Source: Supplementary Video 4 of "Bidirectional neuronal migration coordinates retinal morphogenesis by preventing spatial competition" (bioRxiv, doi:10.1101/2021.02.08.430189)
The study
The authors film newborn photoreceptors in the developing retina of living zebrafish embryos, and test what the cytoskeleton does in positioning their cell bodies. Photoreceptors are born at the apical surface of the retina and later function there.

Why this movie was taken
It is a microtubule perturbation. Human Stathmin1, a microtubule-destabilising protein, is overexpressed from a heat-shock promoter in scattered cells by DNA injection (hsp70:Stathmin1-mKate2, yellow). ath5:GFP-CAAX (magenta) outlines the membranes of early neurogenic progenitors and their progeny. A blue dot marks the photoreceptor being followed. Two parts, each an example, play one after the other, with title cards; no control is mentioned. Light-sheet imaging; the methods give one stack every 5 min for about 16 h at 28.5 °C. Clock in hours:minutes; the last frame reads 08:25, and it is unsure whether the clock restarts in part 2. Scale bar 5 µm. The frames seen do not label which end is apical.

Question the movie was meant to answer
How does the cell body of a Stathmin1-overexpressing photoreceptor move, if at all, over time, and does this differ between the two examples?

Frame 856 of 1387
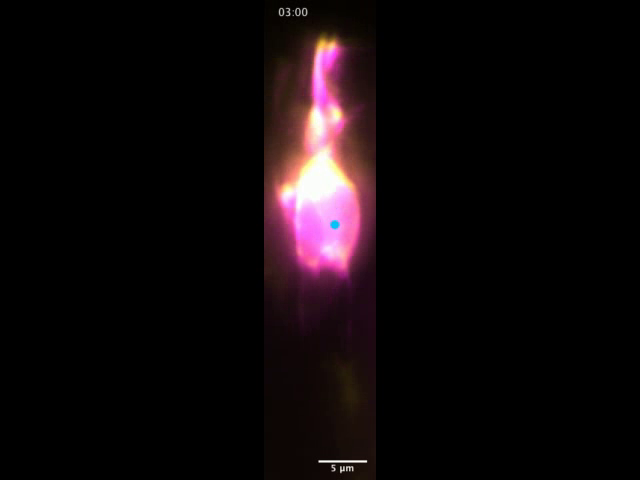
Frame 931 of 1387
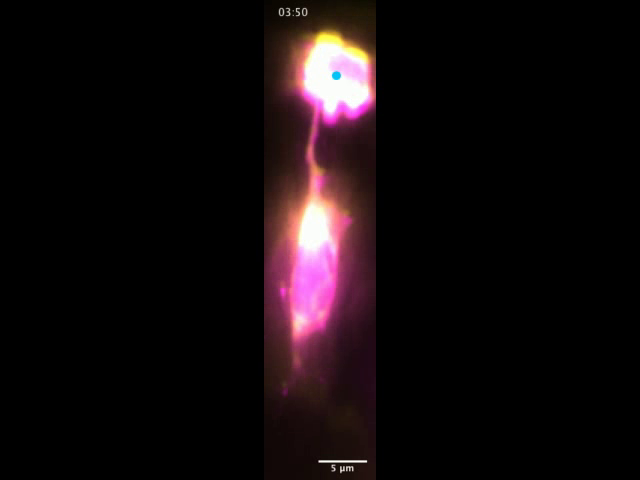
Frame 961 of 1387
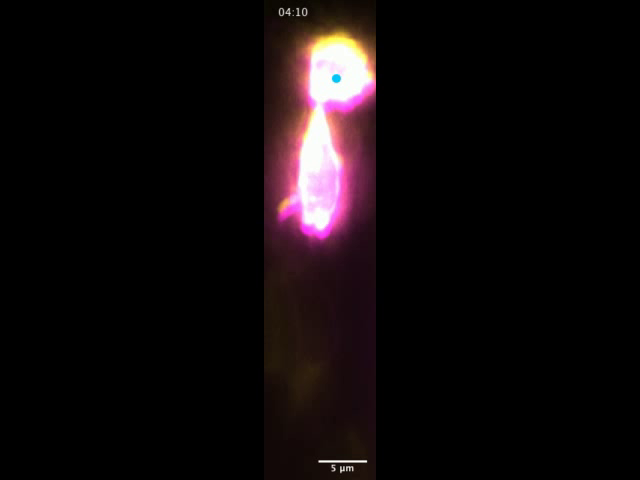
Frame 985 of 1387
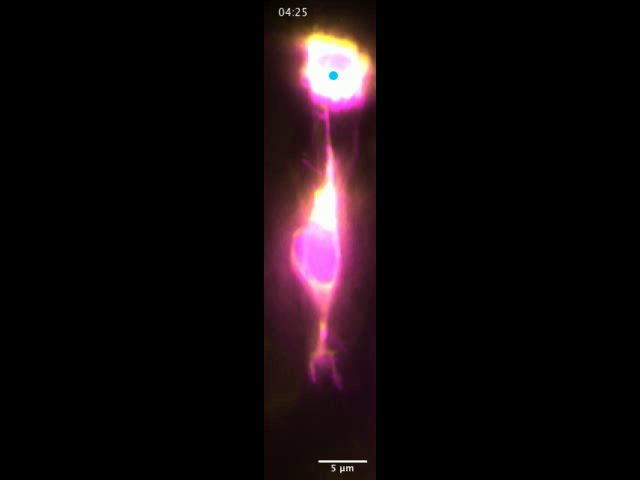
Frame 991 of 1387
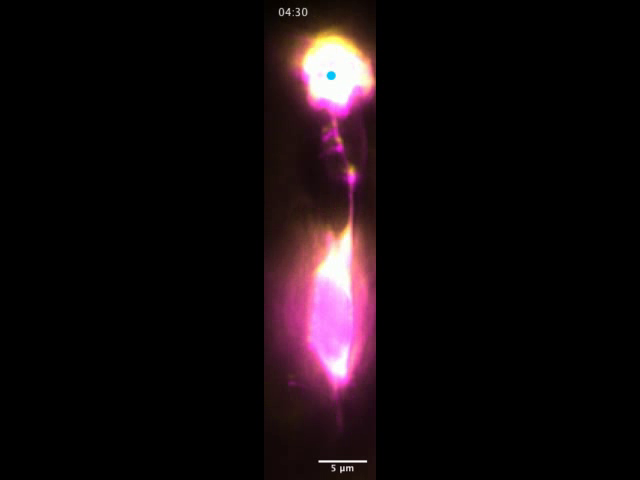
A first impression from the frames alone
The two cells exchange depth order while overlapped, so the marked identity could be swapped. Seen: before 02:15 the marked cell is the deeper one, with an early basal process and up to 25 µm of descent, while the other stays apical. The bodies then merge into one saturated mass, and afterwards the marked cell is the apical one and the other settles basally. Inference: a swap of the dot would give a simpler story, with the early deep cell becoming the basal (ganglion-like) cell and the apical cell being the photoreceptor. The swings before about 02:10 would still be real, but the full return and the second descent would belong to another cell. The movie alone cannot exclude either reading.

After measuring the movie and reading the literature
Sister cells swap depth; tracking dot possibly misassigned
In one fish-retina movie a marked newborn photoreceptor and its neighbour, probably its sister, trade depth while overlapping, and the movie cannot show whether the marker stayed on one cell: position tests lean towards a jump, whereas one published pair without Stathmin1 shows that a real exchange can happen.

Two neighbouring cells, probably sisters, share one column of the retina in part 2, and the question is whether the blue dot jumped between them. The deciding test, unsaturated 3D stacks or a photoreceptor marker, cannot be run here; and the position test that could be run went against continuity of the dot at one step.

What is seen: the dotted cell is the deeper one until about 02:15-02:20, after descending 25.1 µm by 01:15. From about 03:25 it is the apical one and the other cell settles basally. There is not one merger. Two nuclei remain visible in mKate for most of the window: the dot is on the shallower at 02:30-02:50, level at 03:00, on the deeper again at 03:05-03:10, then apical. Only about 03:15-03:20 is largely unreadable. An earlier overlap at 01:55 means that the earlier swings are not wholly exempt.

For a swap: pairing each nucleus with its nearest successor agrees with the dot in 18 of 18 clear earlier steps, but at 02:20-02:30 keeping the dot costs 14.6 µm against 8.1 µm for crossing. The picks are by eye, and the 02:25 picture can be read two ways. The relative mKate/GFP ratio also changes sign there (19 of 22 negative before, 8 of 8 positive at 02:25-03:00), but it changes sign in part 1 too, where identity is clear, so I give it no weight.

Against a swap: the dot's largest steps here, 5.8-6.6 µm per 5 min, are near its earlier maximum of 5.6. All later links favour the dot, weakest at 03:15-03:25. And Extended Data Fig. 1B shows a Stathmin1-free photoreceptor first deeper and later shallower than its sister; Extended Data Fig. 3A has many points with the photoreceptor deeper. That is one exchange among at most five such pairs shown singly; Video S1 shows none in 16 frames. So exchange can happen, but I cannot call it common.

The paper plots this track as one of three in Extended Data Fig. 3F and its stills skip 02:10-03:00 and 03:00-03:30. Cells were chosen by final position and traced in 2D projections. Figures of tissue-wide Stathmin1 do not bear on identity.

Judgement (inferred): real passage 50%, lasting swap 40%, temporary misplacement 10%. The first reader's view that the movie alone cannot decide stands. This is a tracking caveat on one cell.

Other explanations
(a) Lasting dot swap, most likely at 02:20-02:30, about 40%. For: linking 14.6 against 8.1 µm after 18 of 18 agreement in clear steps; saturation; projection tracking; no photoreceptor marker here; the mKate/GFP sign (19 of 22 frames negative before 02:25, 8 of 8 positive at 02:25-03:00) points the same way, though that marker failed its control. Against: exchange exists in one Stathmin1-free pair; the dot's own speed is near its normal range; 3 of 22 early colour readings, including clear frames at 02:10 and 02:15, are positive.
(b) Temporary misplacement from about 02:25, corrected at 02:55-03:05 or 03:15-03:25, about 10%. For: at 02:30 the dot sits at the lower edge of the upper nucleus; those later steps are the next weakest links. Against: keeping the dot is still shorter there.
(c) Repeated or spliced frames: rejected; the picture changes at each 5-min time point. The dot position is identical at 02:10 and 02:15 although the cells change.

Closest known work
Nearest opened: the source preprint 10.1101/2021.02.08.430189, with the same exchange of sister depth in a Stathmin1-free pair and this very track plotted; what is left is only the doubt about identity in one track. PMC8356022 (passages opened): mouse rod nuclei move fast apically and slowly basally, probably displaced by neighbours, tracked in 3D with manual checking; other species and stage, no sister exchange, no Stathmin1. PMC5767219 (review of retinal migration): found, not opened. The published version of this study and the zebrafish ganglion-cell translocation paper were searched for and not returned.

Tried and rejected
(1) mKate/GFP ratio as a fingerprint: marked minus other was negative in 10 of 10 frames at 00:20-01:10, negative in 9 of 12 at 01:15-02:20 (positive at 01:15, 02:10, 02:15), positive in 8 of 8 at 02:25-03:00, negative in 2 of 2 at 03:05-03:10 (other cell GFP-clipped), positive in 10 of 10 later (many clipped). Alone this favours a swap. But in part 1, where identity is clear, the sign also changes (6 positive, 4 negative of 10), so it is not a valid marker; the part 1 sister positions were approximate. (2) Colour of published panels: the marked cell looks more orange at 02:10, 03:00 and 03:30, which argues against a swap; not valid for the same reason. (3) Following the two apical feet: two are visible at 02:40-03:00 but the processes cross or fuse below. (4) Dot speed alone: not discriminating. (5) My first draft called the exchange ordinary and gave a swap 30%; the count (1 of at most 5 pairs) and the linking test did not support that, so both were changed.

